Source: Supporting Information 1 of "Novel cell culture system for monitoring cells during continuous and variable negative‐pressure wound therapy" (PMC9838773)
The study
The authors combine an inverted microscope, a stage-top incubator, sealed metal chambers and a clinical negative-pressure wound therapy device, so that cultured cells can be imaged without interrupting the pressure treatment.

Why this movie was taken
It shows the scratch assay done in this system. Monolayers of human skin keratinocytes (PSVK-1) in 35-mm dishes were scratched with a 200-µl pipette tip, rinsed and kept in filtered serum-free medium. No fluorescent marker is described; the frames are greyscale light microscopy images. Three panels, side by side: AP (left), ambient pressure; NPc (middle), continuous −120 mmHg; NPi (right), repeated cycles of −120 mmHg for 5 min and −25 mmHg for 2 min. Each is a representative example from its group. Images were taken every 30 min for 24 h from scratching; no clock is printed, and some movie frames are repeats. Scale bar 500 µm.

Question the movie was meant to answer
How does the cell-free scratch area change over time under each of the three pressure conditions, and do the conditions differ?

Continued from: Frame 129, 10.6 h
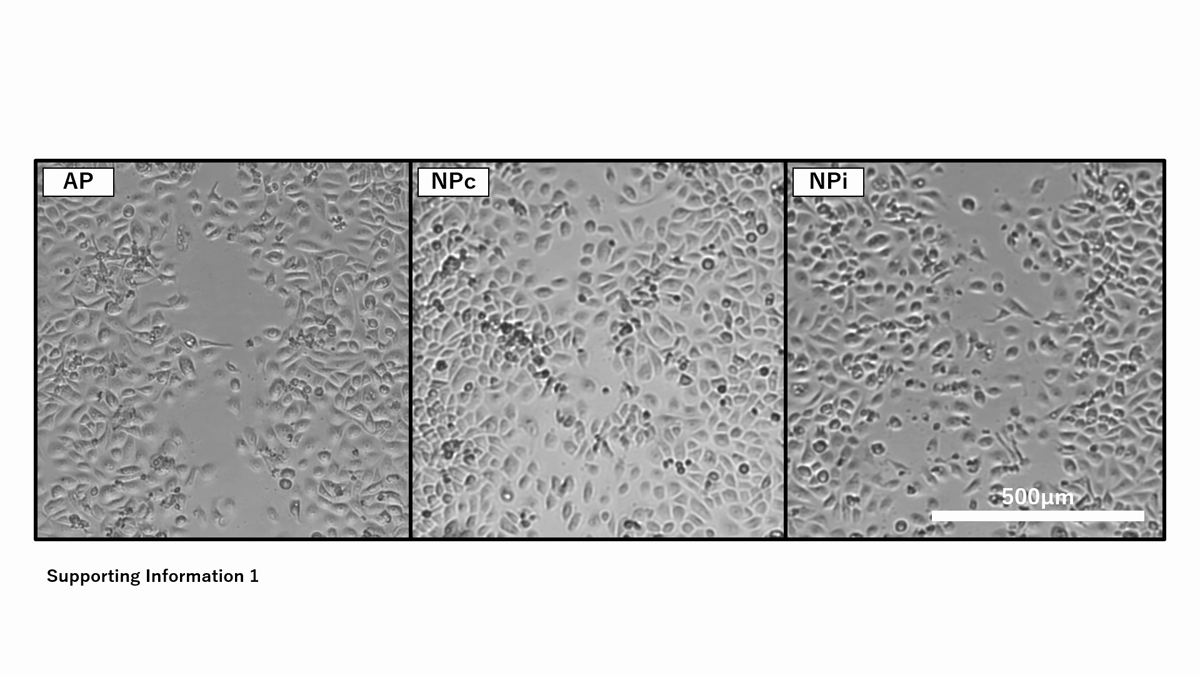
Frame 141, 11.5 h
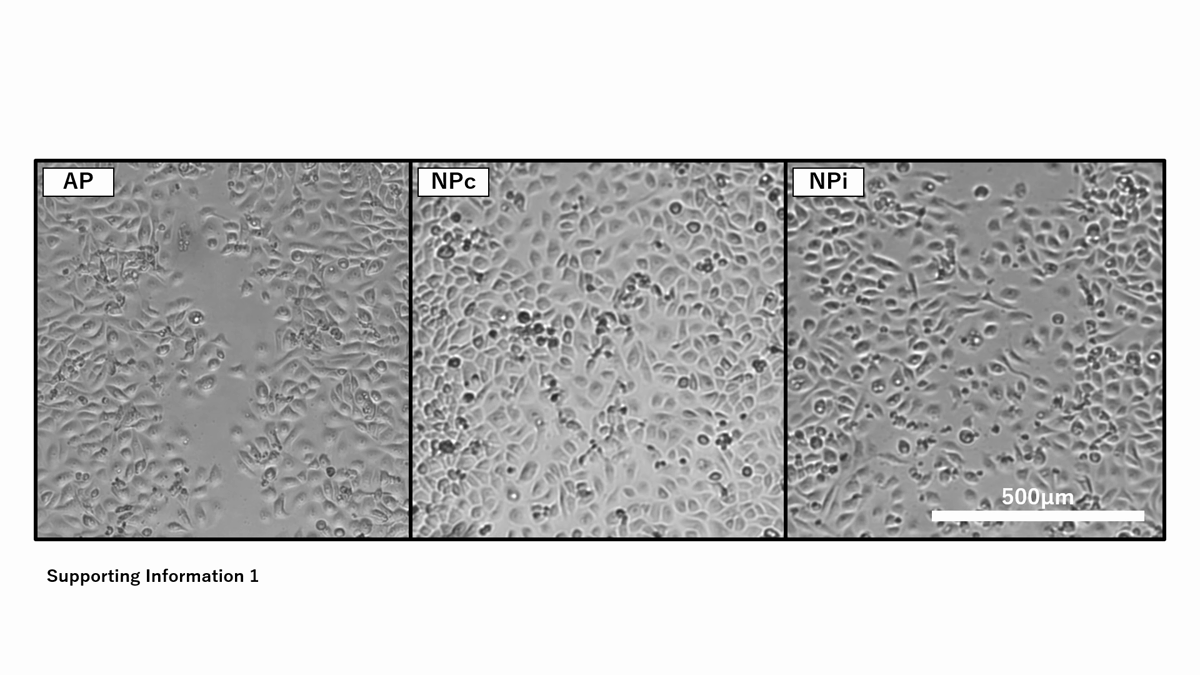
The NPc keratinocytes are now closing the last bare space by spreading as much as by travelling. Broad, flat cells fill most of the upper pocket and the mid-wound opening, leaving narrow slits in a loosely packed layer. With free space disappearing, contact probably starts to restrain their crawling, but new junctions cannot be resolved. The diagonal dark chain splits again into a compact cluster and a separate lower group, so its alignment at 10.6 h was brief. A few sharply rounded cells could be mitotic or loosening; none is seen to divide.

AP's long leader probably released its rear and reached the opposite margin: it lies further across at 11.1 h and is then no longer distinct. Other cells enter its path, narrowing the middle, yet the upper crossing loosens and the lower pocket barely shrinks, so those contacts were not a stable seal.

NPi fills with tapered, scattered migrants, but bare patches remain. NPc is clearly nearest closure; dislodged survivors still prevent attributing this simply to pressure.

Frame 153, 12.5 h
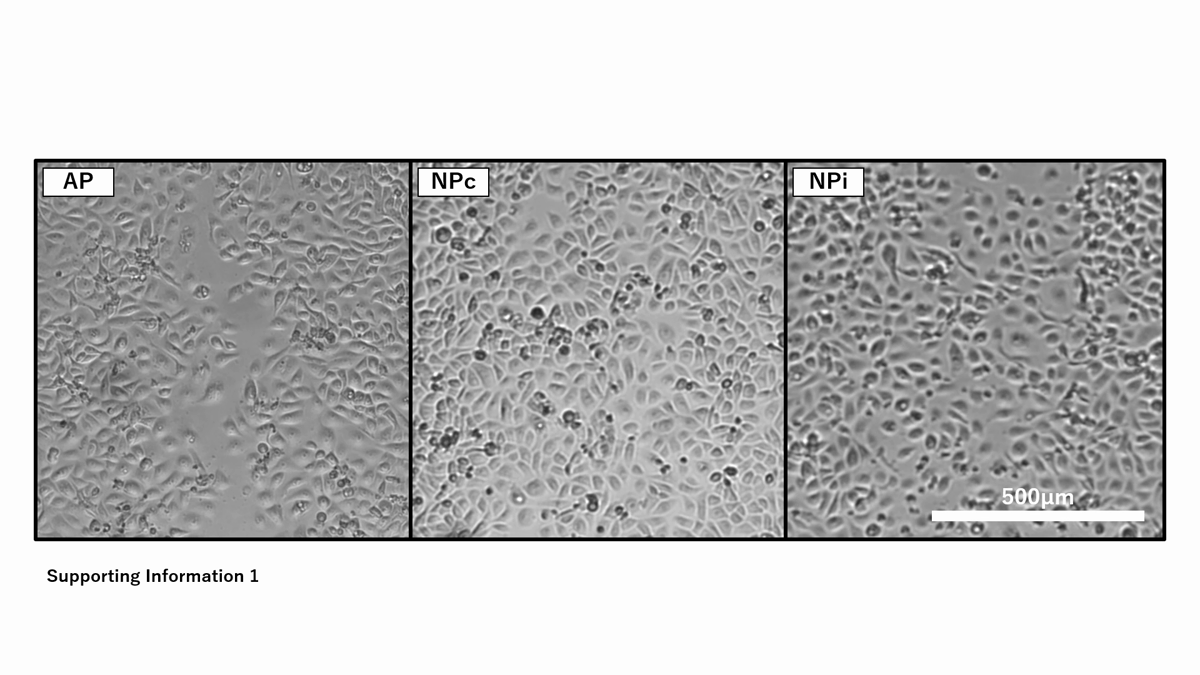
The NPc keratinocytes are shifting from invading the wound to packing as a sheet: most of the former gap is now a mosaic of closely apposed, broad polygonal cells, as expected when contact restrains crawling. Closure is not sealed, however. A small bare patch near the top of the wound becomes clearer, so cells there probably pulled apart or moved on. The compact dark cluster spreads inward and meets neighbouring dark cells, while bodies below remain separate, consistent with rounded cells carried by or resting on a moving layer. New paired round cells could be divisions, but none can be followed through.

In AP, the flank nearer the NPc panel advances along the lower pocket, yet a narrow channel reopens through the upper crossing, confirming that these contacts hold poorly.

In NPi, cells populate the lower bare patches more evenly. Their rounder look at 12.5 h coincides with defocus and should not be read as contraction. NPc remains most closed and AP least, but this single field cannot show that suction is the cause.

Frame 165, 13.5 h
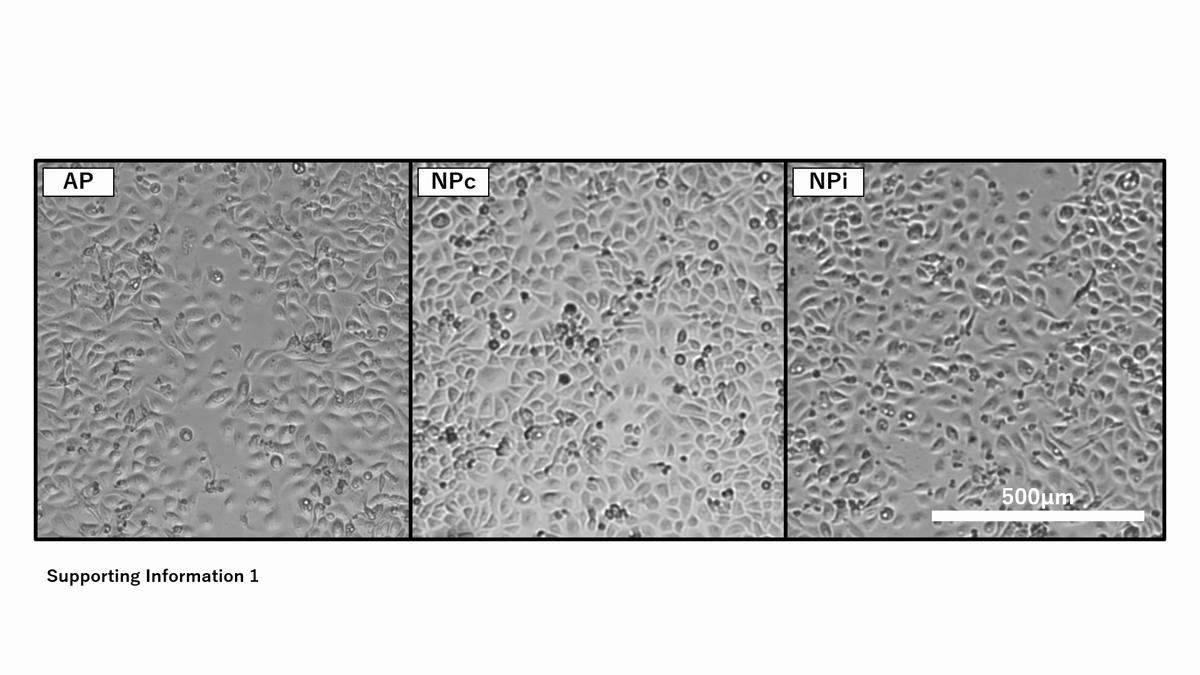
The NPc keratinocytes are finishing the sheet mainly by local spreading and packing, and one gives the clearest sign yet of division. Low in the former wound, where flat cells lay at 12.5 h, a sharply rounded cell stands out at 13.0 h and is replaced by two small, adjoining cells at 13.5 h. That order fits mitotic rounding and cytokinesis, so some proliferation probably continues without serum, though one event adds little to closure. Nearby cells also narrow the bare patch near the top, so the opening noted at 12.5 h was being repaired. The dark cluster becomes more compact, while one round body moves about 50 µm away from it, again suggesting weak attachment.

In AP, cells repopulate the upper channel and bridge mid-wound, splitting the bare area into two pockets. Earlier crossings came apart, so these may too.

NPi cells look spread and tapered again in better focus, supporting defocus as the cause of their rounded look; small bare patches remain. AP remains the least closed.

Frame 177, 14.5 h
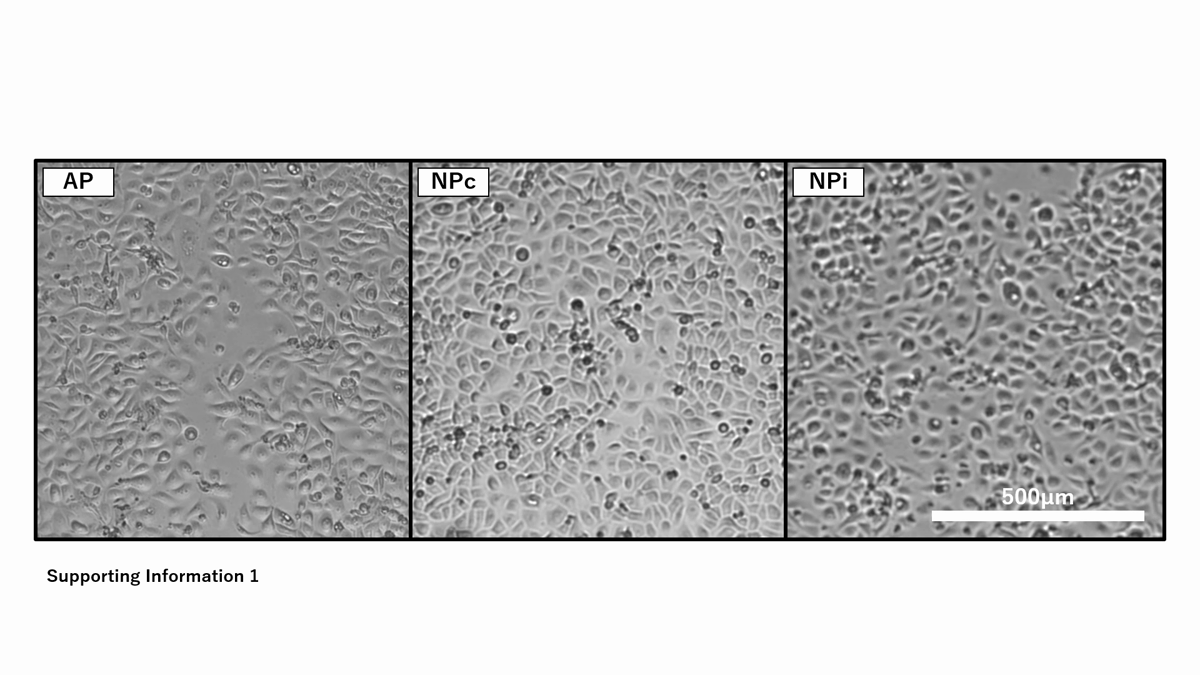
Some NPc keratinocytes are probably dividing as the sheet tightens. The two small cells that formed low in the former wound by 13.5 h are no longer distinct at 14.0 h, and flat cells occupy their place. That fits daughters rebuilding adhesions and respreading, and strengthens the division reading. Beside the dark cluster, an oval cell rounds up by 14.0 h where flatter cells lay, and two touching dark bodies sit there at 14.5 h. This is a second likely division, although cluster cells could have moved in.

NPc cells also fill most of the upper bare patch, continuing its repair, while a thinly populated strip persists at mid-wound. The dark cluster stretches into a looser file, so its compaction was again temporary.

In AP, elongated cells still reach into mid-wound, but bare space runs past them and the pockets are not securely separated; it remains least closed. NPi keeps a patch near its top; its rounded cells again coincide with defocus.

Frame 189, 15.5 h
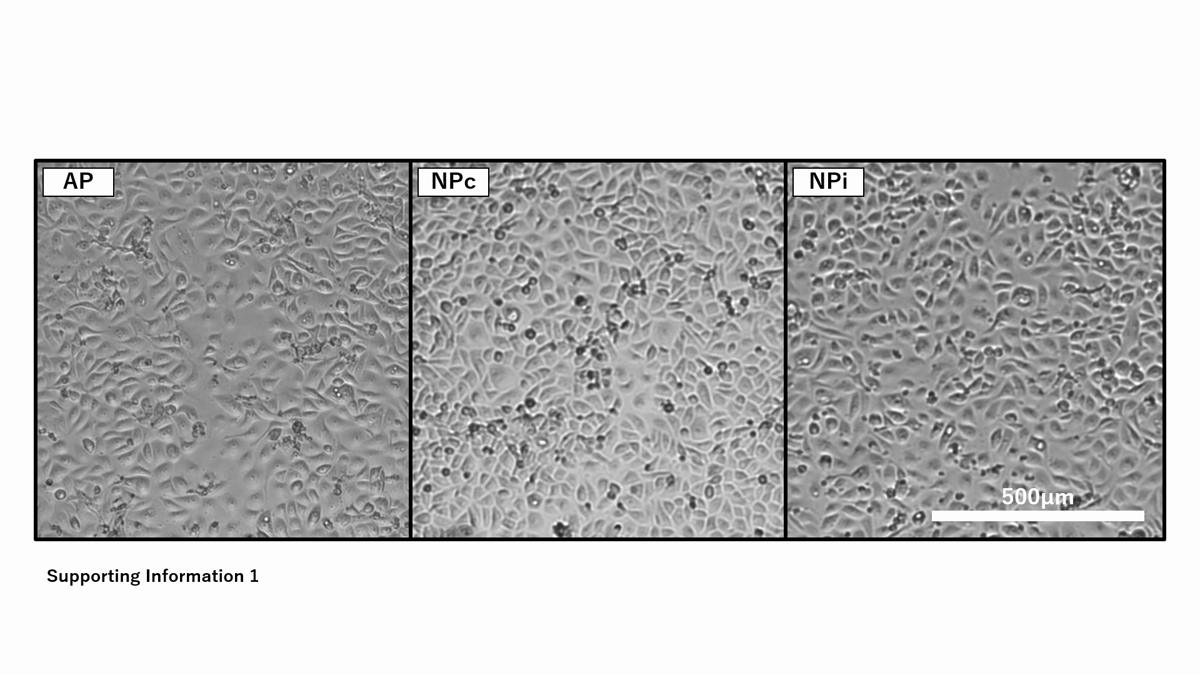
NPc keratinocytes are dividing as well as packing, and the evidence is now stronger. In the upper part of the layer, a large round cell seen at 14.5 h gives way by 15.0 h to two small touching cells in the same place, and flat cells occupy the spot by 15.5 h. About 65 µm away, where flat cells lay, another cell rounds up at 15.0 h and is a pair at 15.5 h. This order fits mitotic rounding, cytokinesis and respreading, so serum withdrawal has not stopped the cycle. Closure of the thin mid-wound strip still looks mainly like spreading and inward crawling by its neighbours. The dark pair beside the cluster is no longer distinct, as expected if they were daughters, while the cluster again breaks into groups.

AP cells populate the upper channel further, but bare pockets persist and it remains least closed. NPi cells elongate into the top patch, narrowing it; their spread shape again returns with focus.

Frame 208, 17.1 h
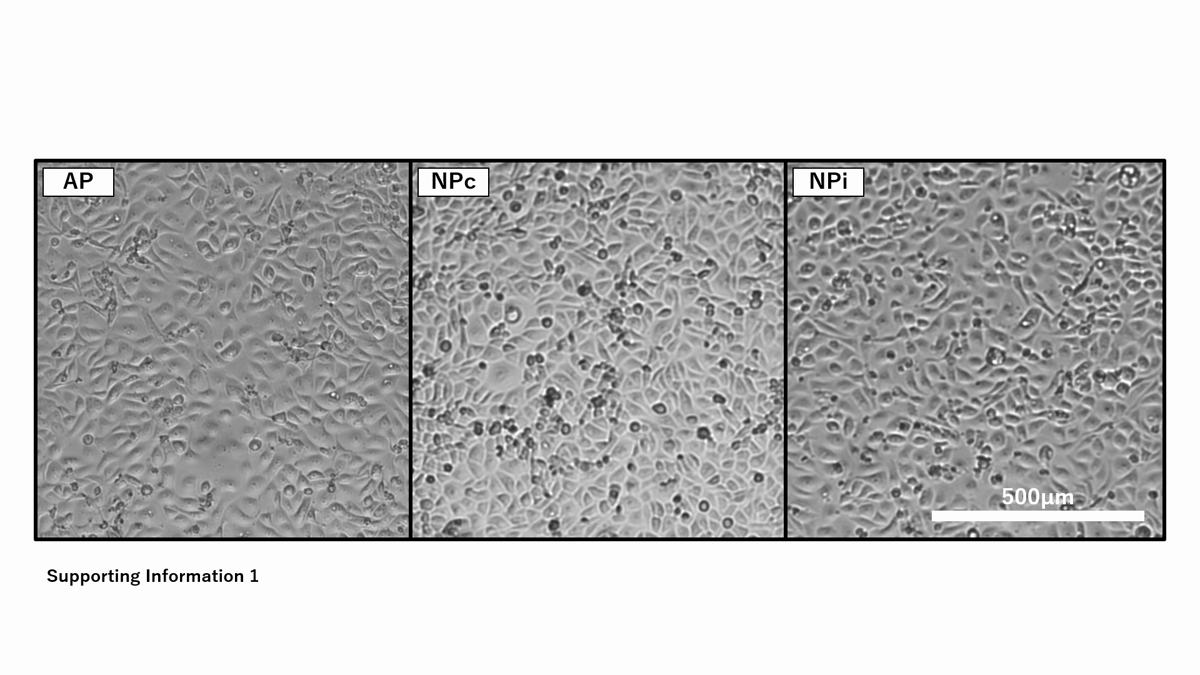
Continuous migration has brought all three keratinocyte layers close to closure. In NPc, cells have crossed and spread over the thin mid-wound strip; most of it was filled by 16.6 h and it is now a mosaic of apposed polygonal cells. About 300 µm from the strip, near the former wound margin, one exceptionally broad, flat cell has kept that shape since about 13.5 h, showing that spreading as well as cell number covers area; it may be polyploid, senescent or differentiating, but shape alone cannot tell.

More sharply rounded cells stand out across NPc. Near the broad cell, a rounded cell at 16.6 h gives way to a touching pair at 17.1 h, probably another division. Other rounded cells, especially those in the still-regrouping dark clusters, may instead be loosely attached, dying or squeezed upward by crowding.

AP cells have now populated mid-wound, so its earlier unstable crossings have become broader, but a sparse lower pocket remains. NPi's top patch is largely filled. AP is catching up, which suggests the conditions differ more in timing than in ability to close.

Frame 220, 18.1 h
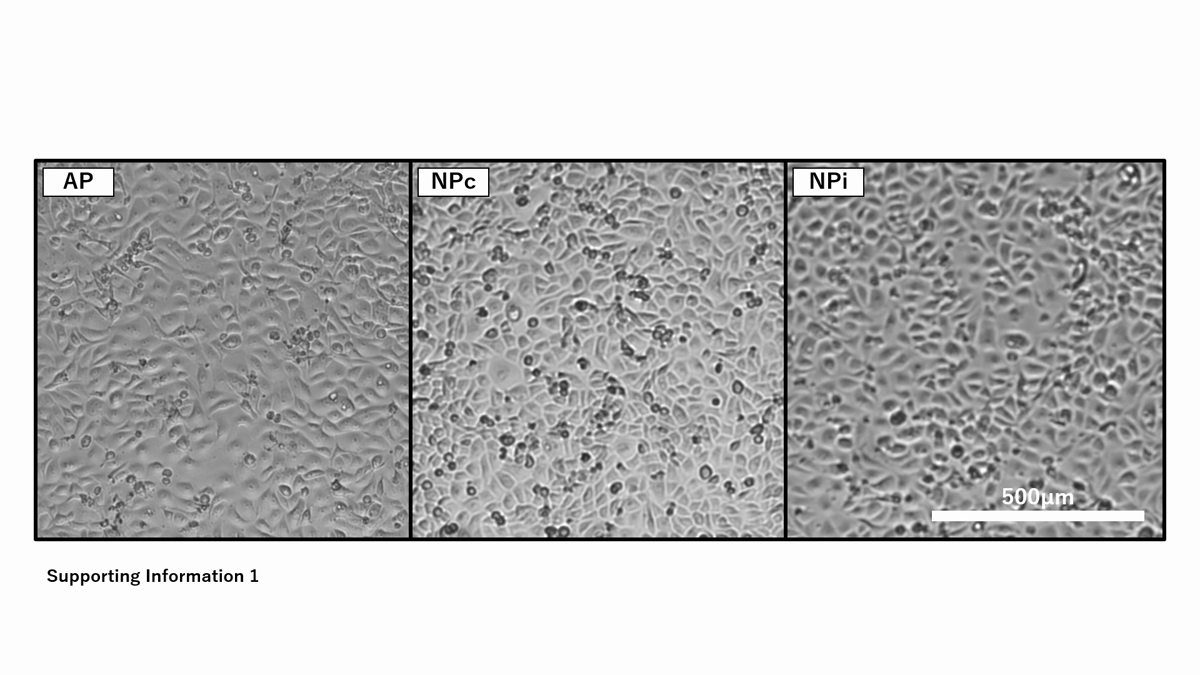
Several NPc keratinocytes complete division almost together, so the former wound is now gaining cells as well as holding its cover. Low in the layer, two neighbouring round cells at 17.1 h are each a touching pair at 17.6 h and no longer distinct at 18.1 h, as expected if daughters respread. An oval cell nearer mid-height also becomes a pair by 17.6 h. Closer to the centre, a large cell rounds up by 17.6 h where flat cells lay, then gives way to a knot of small bodies, probably daughters joined by neighbours. Many round cells are therefore mitotic rather than dying, although the dark clusters keep regrouping without flattening and may be loosely attached.

The very broad cell stays flat and almost stationary, arguing against a brief spreading phase.

AP cells keep spreading through mid-wound, but the lower pocket remains sparse. NPi's closure cannot be judged finely at 18.1 h because its rounded look again comes with defocus.

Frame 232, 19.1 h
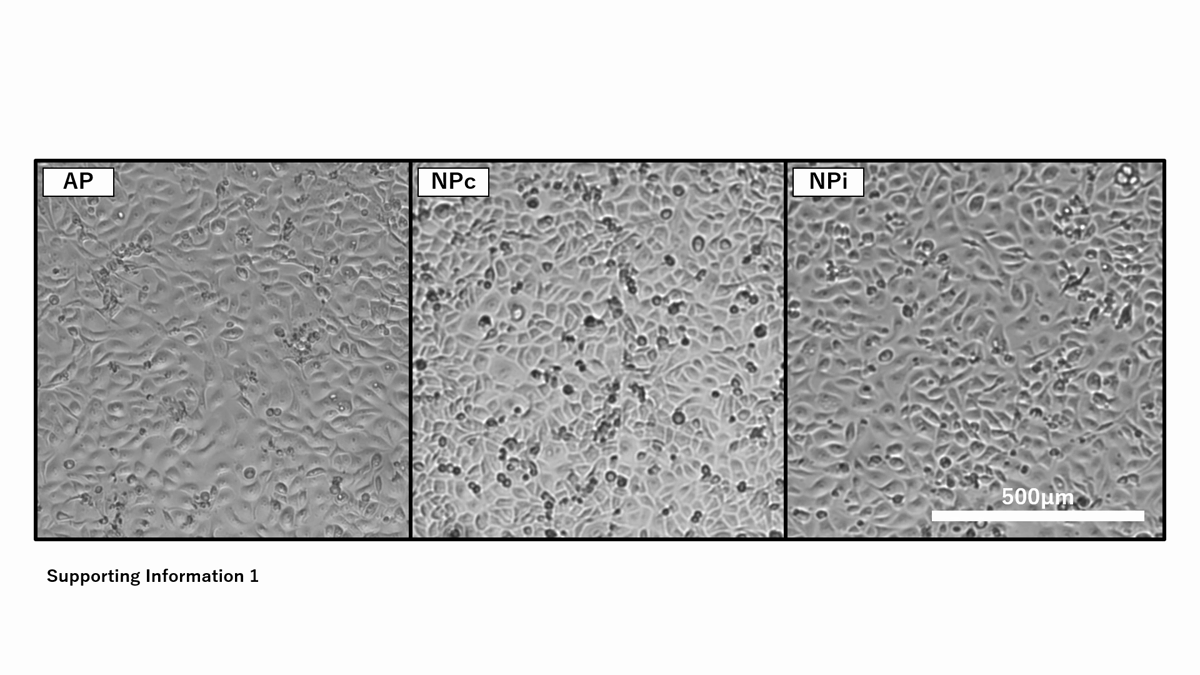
The NPc layer keeps renewing itself by division while staying closed. Low in the layer, a cell rounds up by 18.6 h where flat cells lay, then gives way to a touching pair at 19.1 h, fitting mitotic rounding and cytokinesis. Touching pairs present nearby at 18.1 h are gone by 18.6 h, as expected if daughters respread. A large cell that rounds up in the lower half by 18.6 h is still single at 19.1 h, and other cells near the top have just rounded, so they may be entering mitosis.

Not every round cell fits this cycle: one near the top stays round throughout, suggesting delayed mitosis or weak attachment. The dark clusters stretch into loose files without flattening, while the very broad cell holds its shape.

NPi cells again look tapered and spread once focus returns, forming a nearly continuous layer with thin areas. AP's lower pocket holds broad, flat cells but remains sparse, so its closure has slowed.

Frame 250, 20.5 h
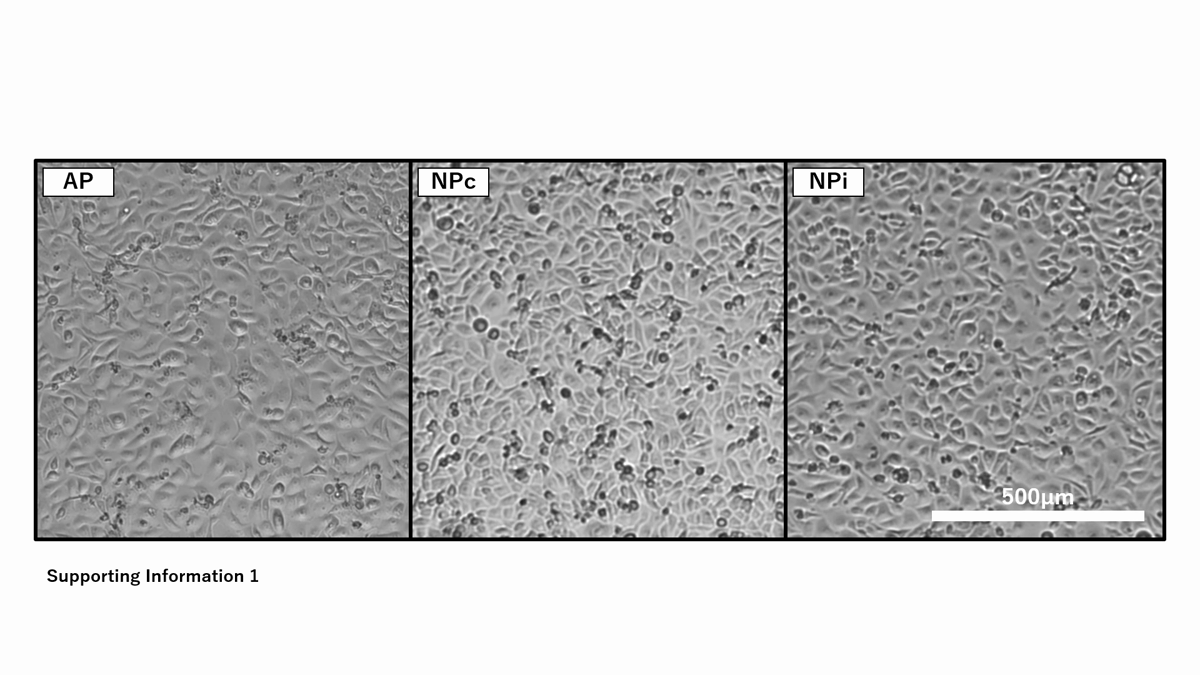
NPc keratinocytes keep dividing within the closed layer, and the large round cell left undecided at 19.1 h now fits mitosis: it becomes a touching pair by 19.5 h. The two probable daughters then behave differently: by 20.0 h one is pale and flattening, while the other stays round and leaves only a small dark body by 20.5 h, so respreading is uneven and that daughter may be loosely attached or dying. In the upper layer, two neighbouring oval cells also give way to pairs by 19.5 h. More revealing, a broad, flat cell close to the very broad one draws in to an oval by 20.0 h and stands out as an unusually large sphere at 20.5 h. It is probably entering mitosis, so broad spreading need not mean cell-cycle exit, although detachment is possible until it divides. The very broad cell itself stays flat.

One dark cell below it stays round throughout, so not all rounding is mitotic. The dark clusters disperse into smaller groups.

AP's lower pocket remains thinly covered by broad cells, while NPi shows little further closure beyond its recurring focus changes; coverage now changes slowly in all three.

